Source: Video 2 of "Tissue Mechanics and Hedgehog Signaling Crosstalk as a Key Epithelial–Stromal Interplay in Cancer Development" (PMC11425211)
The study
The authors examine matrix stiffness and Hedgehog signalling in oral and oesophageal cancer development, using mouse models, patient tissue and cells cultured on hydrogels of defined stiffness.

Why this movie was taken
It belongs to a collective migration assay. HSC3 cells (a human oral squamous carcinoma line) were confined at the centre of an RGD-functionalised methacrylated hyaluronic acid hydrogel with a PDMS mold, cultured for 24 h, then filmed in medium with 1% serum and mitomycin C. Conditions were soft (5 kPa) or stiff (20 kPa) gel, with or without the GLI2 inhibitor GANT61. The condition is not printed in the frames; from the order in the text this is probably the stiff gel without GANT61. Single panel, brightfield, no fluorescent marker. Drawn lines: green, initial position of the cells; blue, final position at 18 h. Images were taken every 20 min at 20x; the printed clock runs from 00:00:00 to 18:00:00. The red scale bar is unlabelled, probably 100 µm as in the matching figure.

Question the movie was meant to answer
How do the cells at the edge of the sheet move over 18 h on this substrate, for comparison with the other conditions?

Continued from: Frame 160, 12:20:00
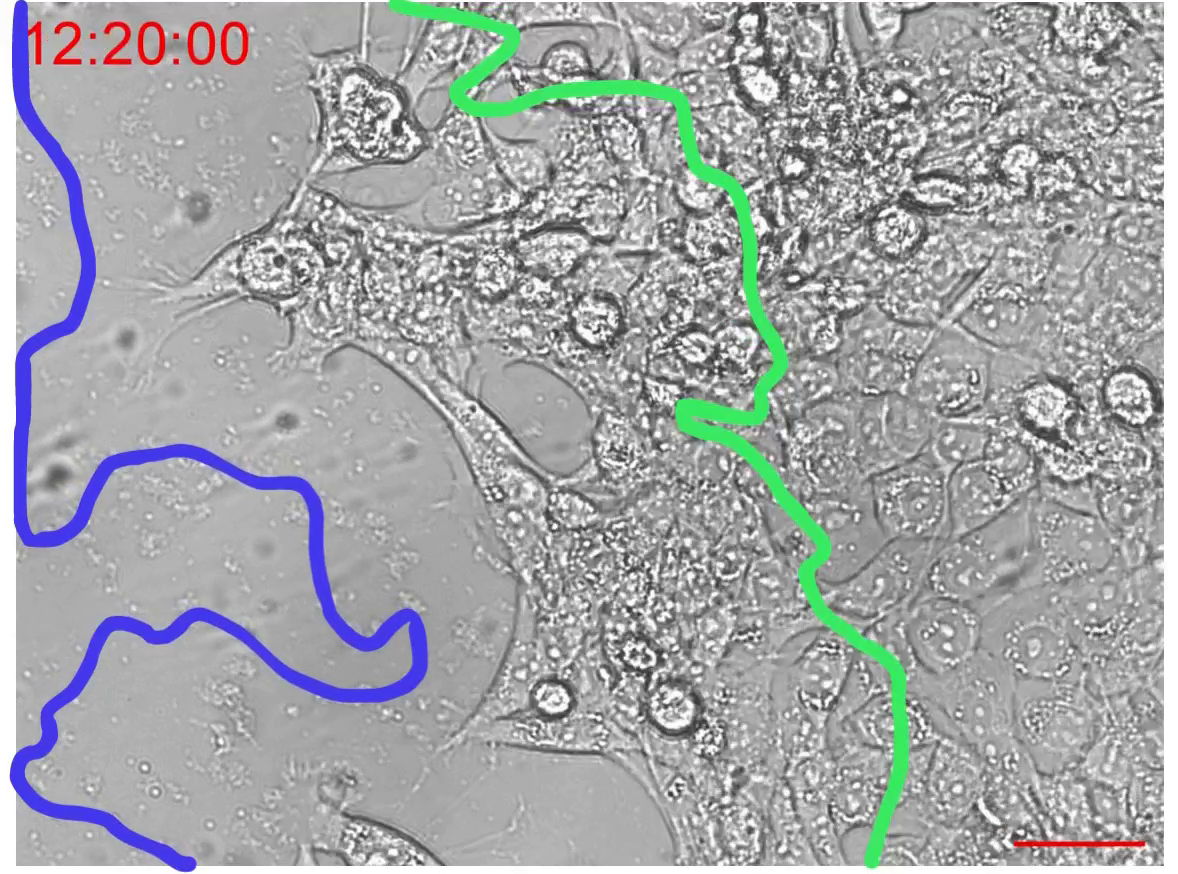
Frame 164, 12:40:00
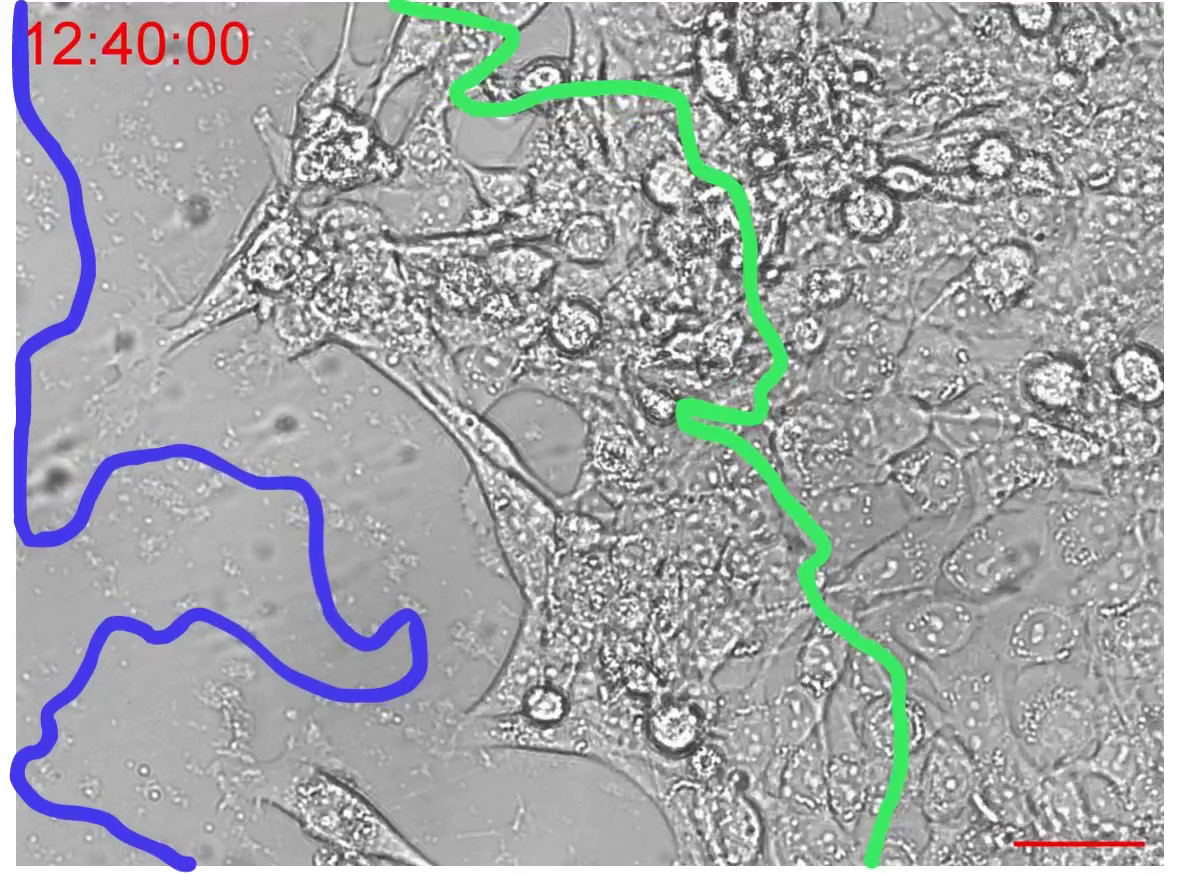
The HSC3 wedge rebuilds its front by re-aiming and tightening rather than advancing. Its rounded leader stays nearly in place, but the spikes ahead give way to pointed processes angled toward the lower front. The upper clump moves about a quarter of a scale bar closer, and taut strands now run past it into these processes, so the two groups probably share contractile tension while the tip regrips.

That pull has a cost: cells behind the clump stretch into thin arms, and a smooth gap opens in the recess that had been filling. Deeper in the upper sheet, many bodies shift outward by roughly a fifth of a scale bar, so followers gain ground while the leader stalls. One flat interior cell shrinks to a star shape with thin attachments, perhaps from local contraction or loss of grip; another rounds up on a long fibre, which could equally be the start of mitosis.

The bridge gap stops shrinking and the lower corner slips back slightly. The separate spindle cell advances farther into view with a frayed, spread front.

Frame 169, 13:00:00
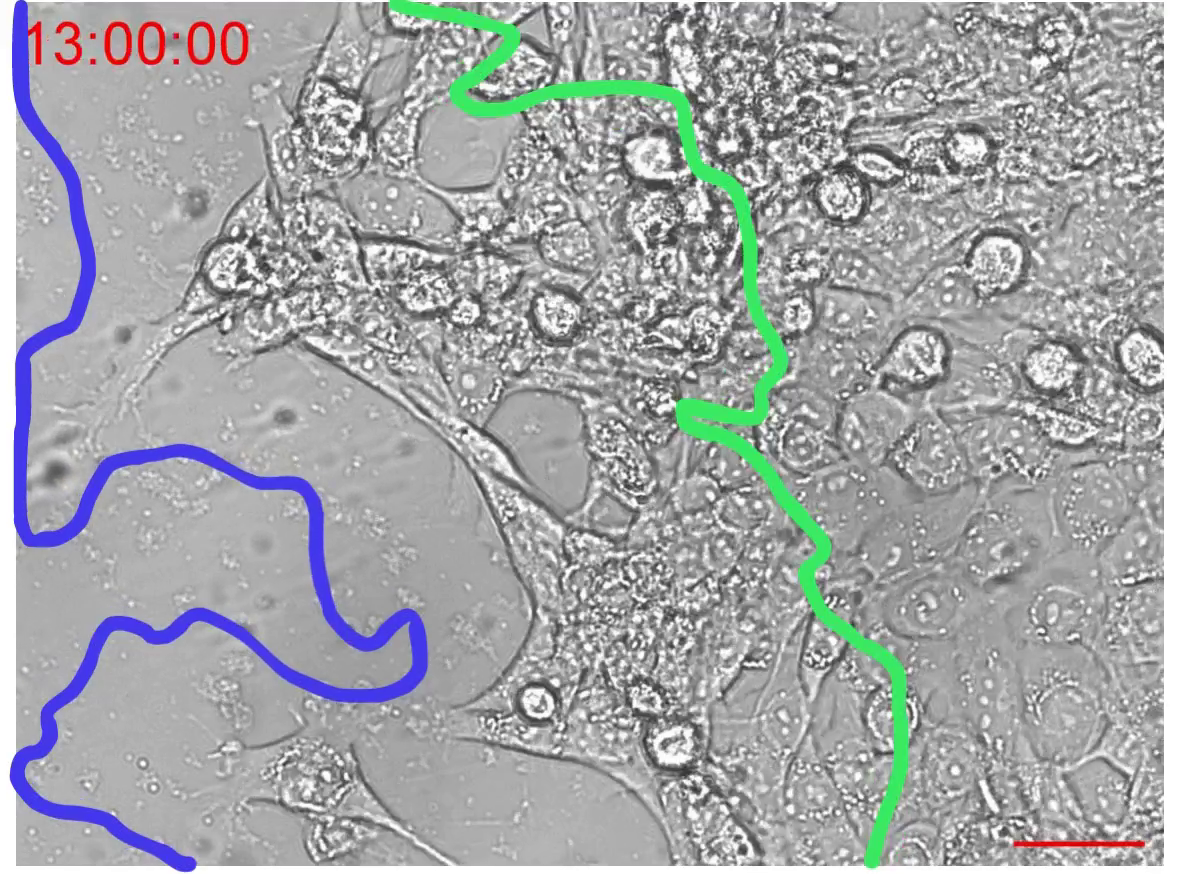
The HSC3 leader has regripped and moves again: its body advances about a third of a scale bar, and its re-aimed processes merge into one frayed protrusion reaching nearly a scale bar farther toward the lower front. Body and tip moving together suggest that new adhesions at the tip hold while actomyosin pulls the cell up behind them.

Many round cells in the upper sheet move outward again by about a fifth of a scale bar, so followers travel with the leader. The flow strains the tissue: the smooth recess gap enlarges beneath the upper clump, and a second small hole opens beside the bridge gap.

Deeper in the sheet, a formerly flat area now holds a bright teardrop-shaped cell with a tapered point. Cells entering mitosis dismantle their adhesions and round up on retraction fibres (PMC9106588), but partial detachment can look much the same (PMC10165398), so rounding within 20 minutes suits either and this frame cannot decide.

The separate spindle broadens its front and advances slightly; a second body now lies beside it, probably a companion cell entering or a daughter.

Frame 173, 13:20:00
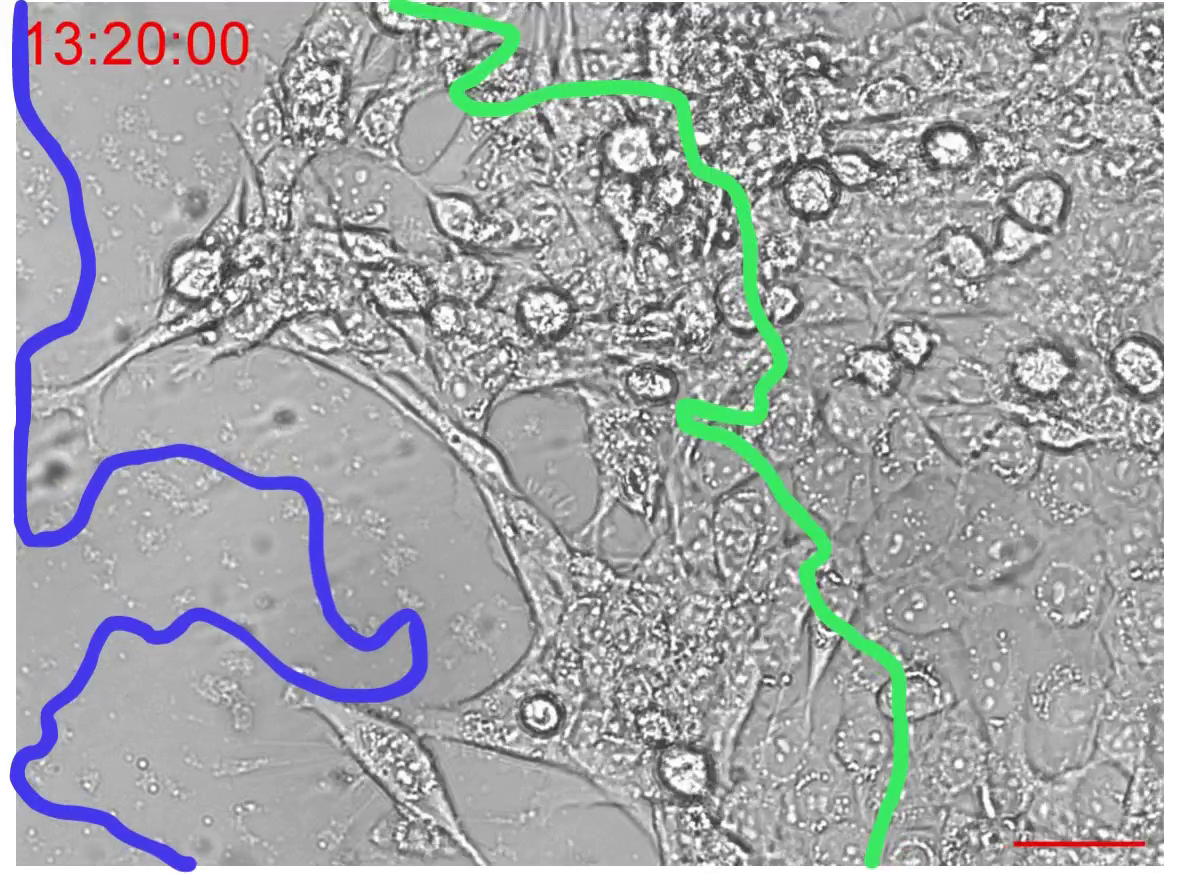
The HSC3 leader keeps converting grip into advance. Its body moves about another quarter of a scale bar, and its frayed protrusion narrows into a taut, forked process reaching almost to the final line. New tip adhesions are probably bearing load while actomyosin draws the body forward. The upper recess gap shrinks as cells close around it, whereas the hole beside the bridge gap opens further, so tension remains uneven.

Deeper in the sheet, two smaller round cells now sit side by side where the teardrop cell was, which favours division. The large round cell nearby has also become two smaller bodies, probably a second division, and a third, newly rounded cell lies against them. Cells already past replication could still divide in mitomycin, or the block may be incomplete.

The separate spindle loses its broad front, leaving straight fibres that are probably retraction fibres. Its body shifts back more than half a scale bar toward the sheet, and it re-polarises with a tip near the lower corner's thin process, possibly touching it.

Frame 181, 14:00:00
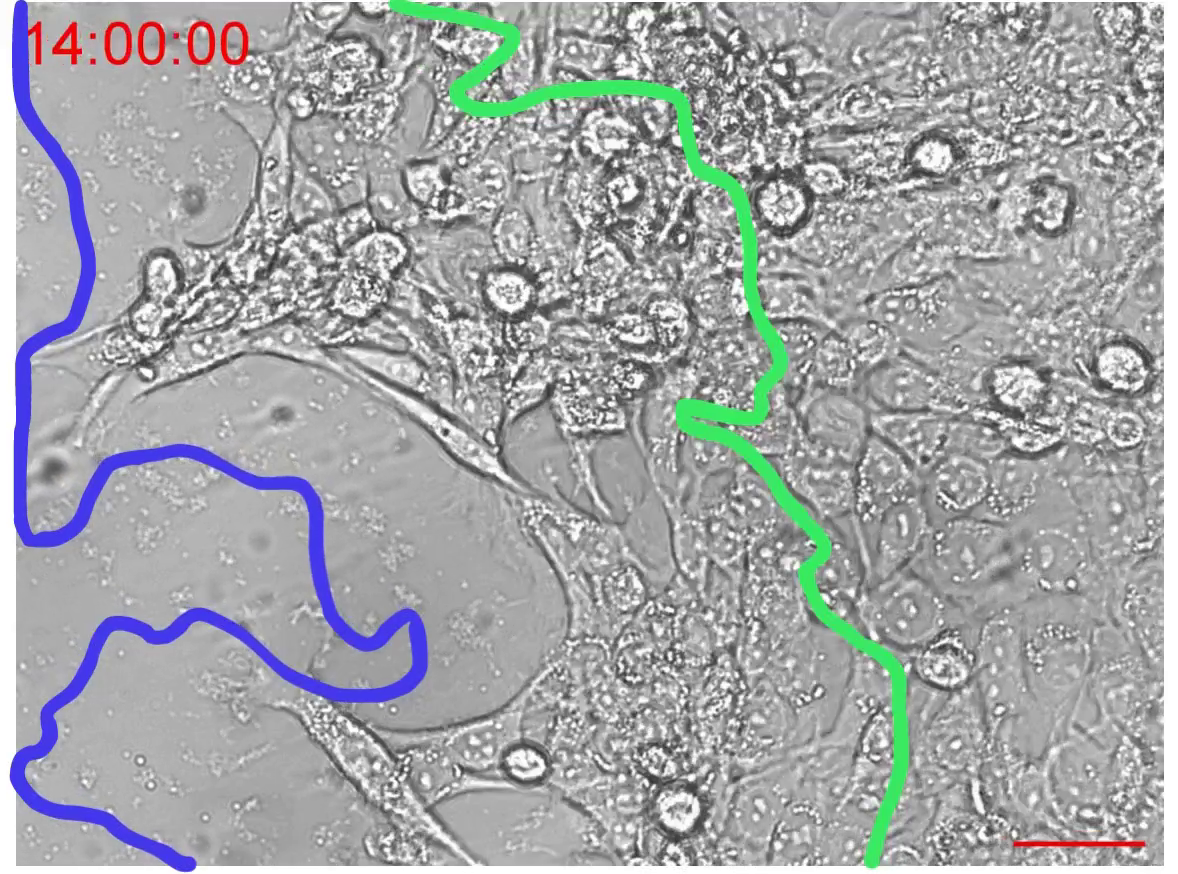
The HSC3 wedge keeps advancing, but its pull now visibly strains the tissue beside it. The leading bodies creep by 13:40, then extend about a third of a scale bar, with thin processes touching the final line. A pinched pair of rounded lobes now sits where one round leader was; a faint band across its body at 13:40 leans toward division, though blebbing or a neighbour alongside remains possible. The upper clump backs away and its link stretches into a stalk, suggesting a tug-of-war through junctions.

Near the bridge, the cell between the two gaps retracts toward the wedge, mostly by 13:40, leaving taut tethers across the joined opening. The bridge thins while the concave lower margin retreats about a quarter of a scale bar, so local grip probably yields to contraction. Farther down, the corner spreads against the spindle, apparently adding it to the sheet.

Round cells deeper in the upper sheet still drift outward. The suspected daughter pairs flatten, which supports division, and the cell that rounded beside one of them shows a central band like a metaphase plate at 13:40 and is splitting by 14:00: the clearest mitosis yet.

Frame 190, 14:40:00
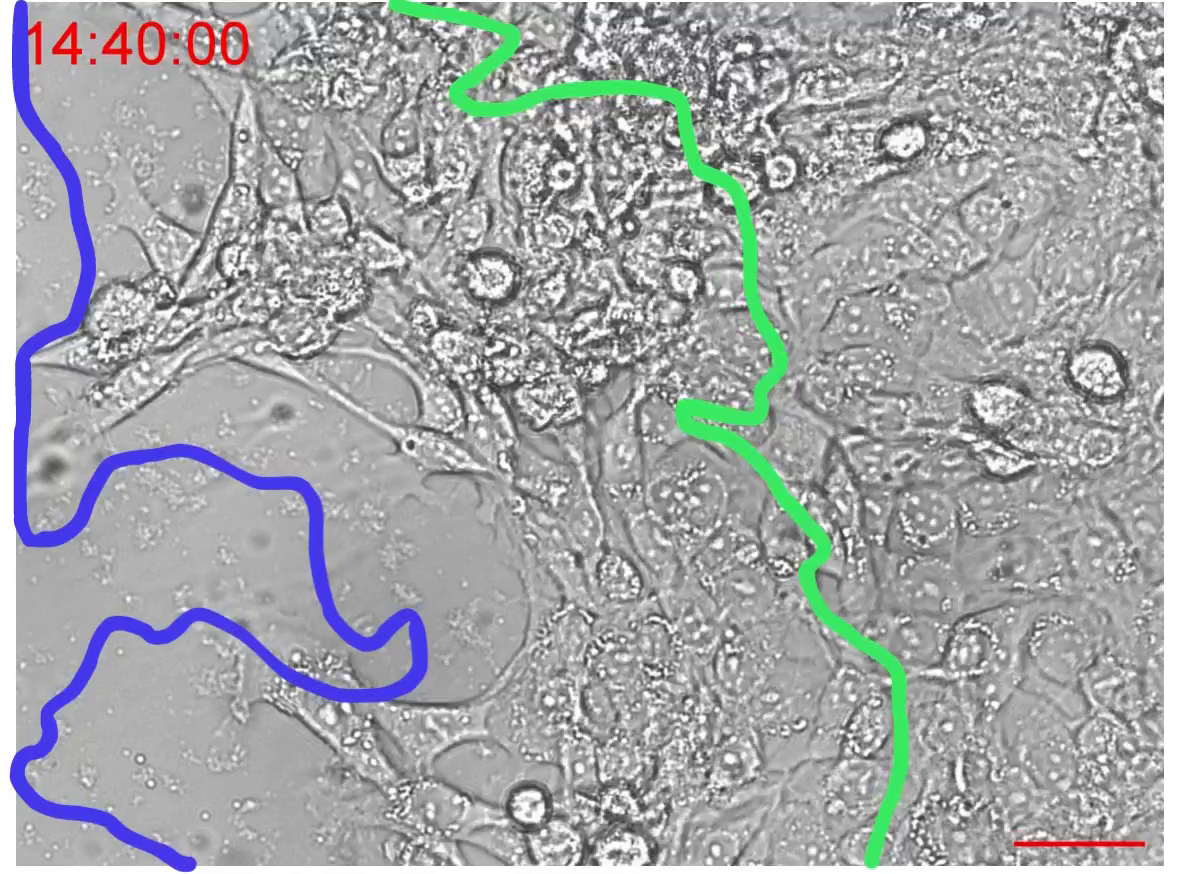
The HSC3 sheet now repairs the strain behind its wedge, and the wedge still advances. Flat cells spread into the joined gap from its inner side by 14:20 and fill most of it by 14:40, leaving one long tether. The concave margin gains about a third of a scale bar, so the loss of grip I inferred at 14:00 was temporary.

At the tip, the two lobes become one granular body about a quarter of a scale bar farther out, beside a newly flattened fan. One lobe may have spread, but this does not settle whether they were daughters. Below it, a spindle-shaped body moves into the earlier thin process, probably actomyosin drawing a cell along established adhesions.

The bridge thins as its cell body slides toward the sheet, and a pocket opens behind it. The upper link lengthens, while flat cells fill in beside it, perhaps sharing the load.

Lower down, the separate spindle shortens and loosens against the corner. Round interior cells drift outward again. The cell that was splitting at 14:00 is a pair at 14:20 and flat by 14:40, completing a division; such respreading supplies area to the front.

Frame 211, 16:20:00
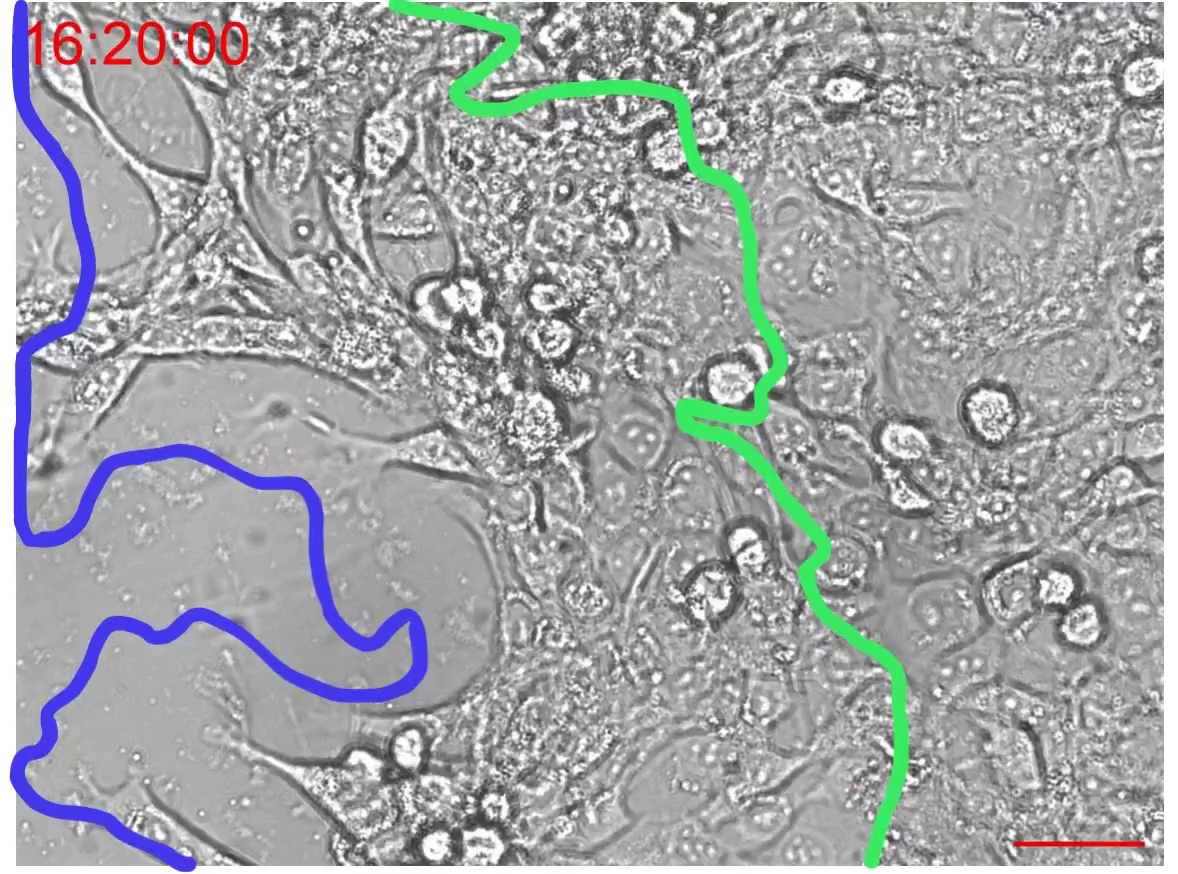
The HSC3 wedge now anchors a connected front instead of outrunning its support. Its leading bodies reach and pass the final line by about 15:40, while spindle-shaped cells from above join it, framing patches of bare gel. Its lower margin becomes smooth and taut, consistent with shared actomyosin tension. The long tether to the bridge cell thins to a thread and breaks between 16:00 and 16:20, leaving a fragment on the gel, yet the wedge holds, so its own adhesions probably carry the load. The concave margin gains only about a quarter of a scale bar.

Behind it, heaped cells flatten and two persistently round cells drift outward almost a scale bar, evidence that the sheet carries poorly spread cells.

The lower corner fans out, then narrows by 15:40, leaving fibres ahead, so its grip is again temporary. One of its cells rounds at 16:00 and is two bodies by 16:20.

Deep in the sheet, one cell rounds by 15:40 and is a pair by 16:20, probably mitosis; the heap's round cell also becomes two-lobed. Divisions this late weaken my view that only cells past replication divided; the mitomycin block is probably incomplete.

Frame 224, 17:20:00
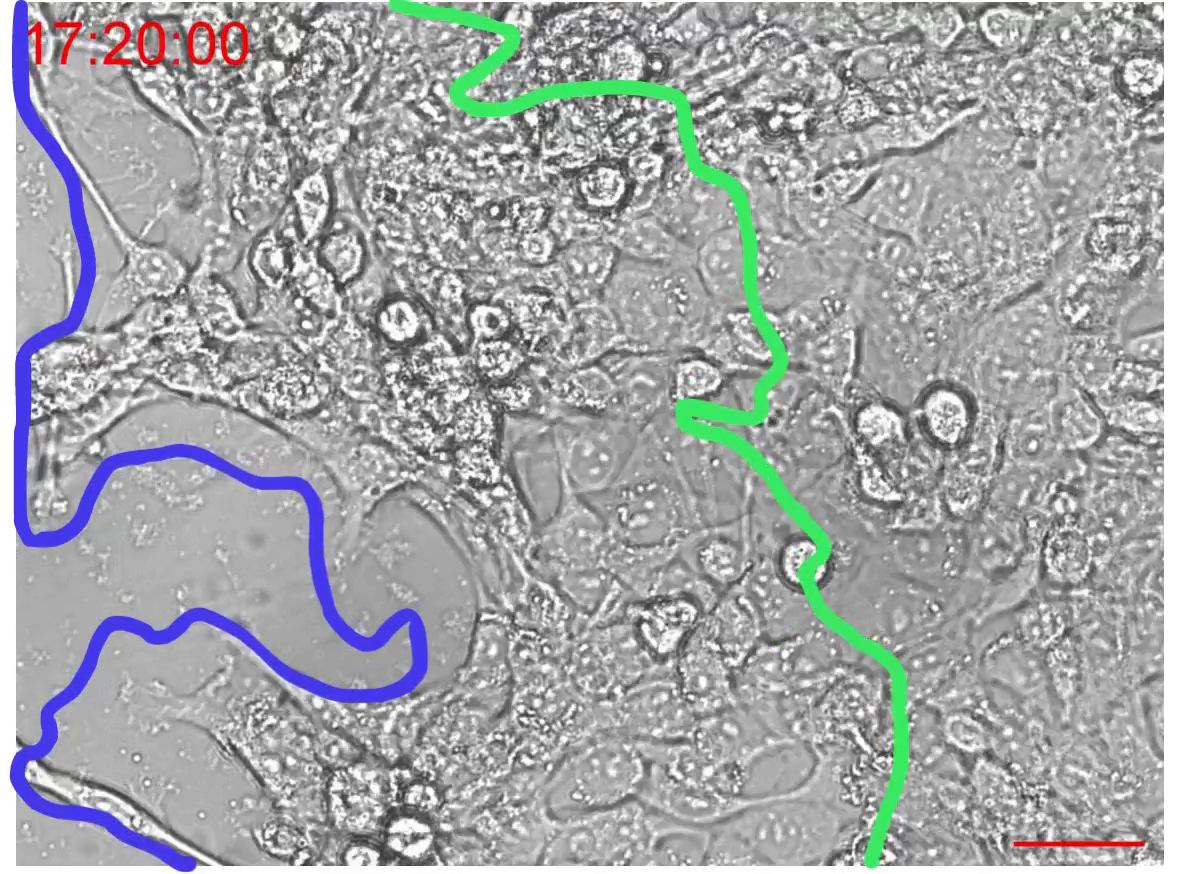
The HSC3 front now spreads sideways and consolidates rather than extending a new leader. The wedge draws its side processes in, and its lower margin moves about a third of a scale bar over the gel toward the lower front. The bridge cell, separate at 16:20, merges with that margin by 17:00. Contact plus shared actomyosin tension could zip the two together. Above the wedge, the spindle strand thins to a fine tail as its body settles against the wedge, leaving bare gel open on both sides.

The heaped cells shift outward and pull taut strands behind them, while the small gap above them closes. Round cells deeper in drift outward by roughly a third of a scale bar.

The lower corner fans out again into flat cells, and a long spindle below it reaches the final line by 16:40.

The late pairs at the corner and deep in the sheet flatten, which supports division. A further deep cell is round with a midline band at 16:40, two bodies at 17:00 and flattening by 17:20, so mitosis continues more than 16 hours into the assay. Another cell near the starting line rounds by 17:00, from mitosis or lost grip.

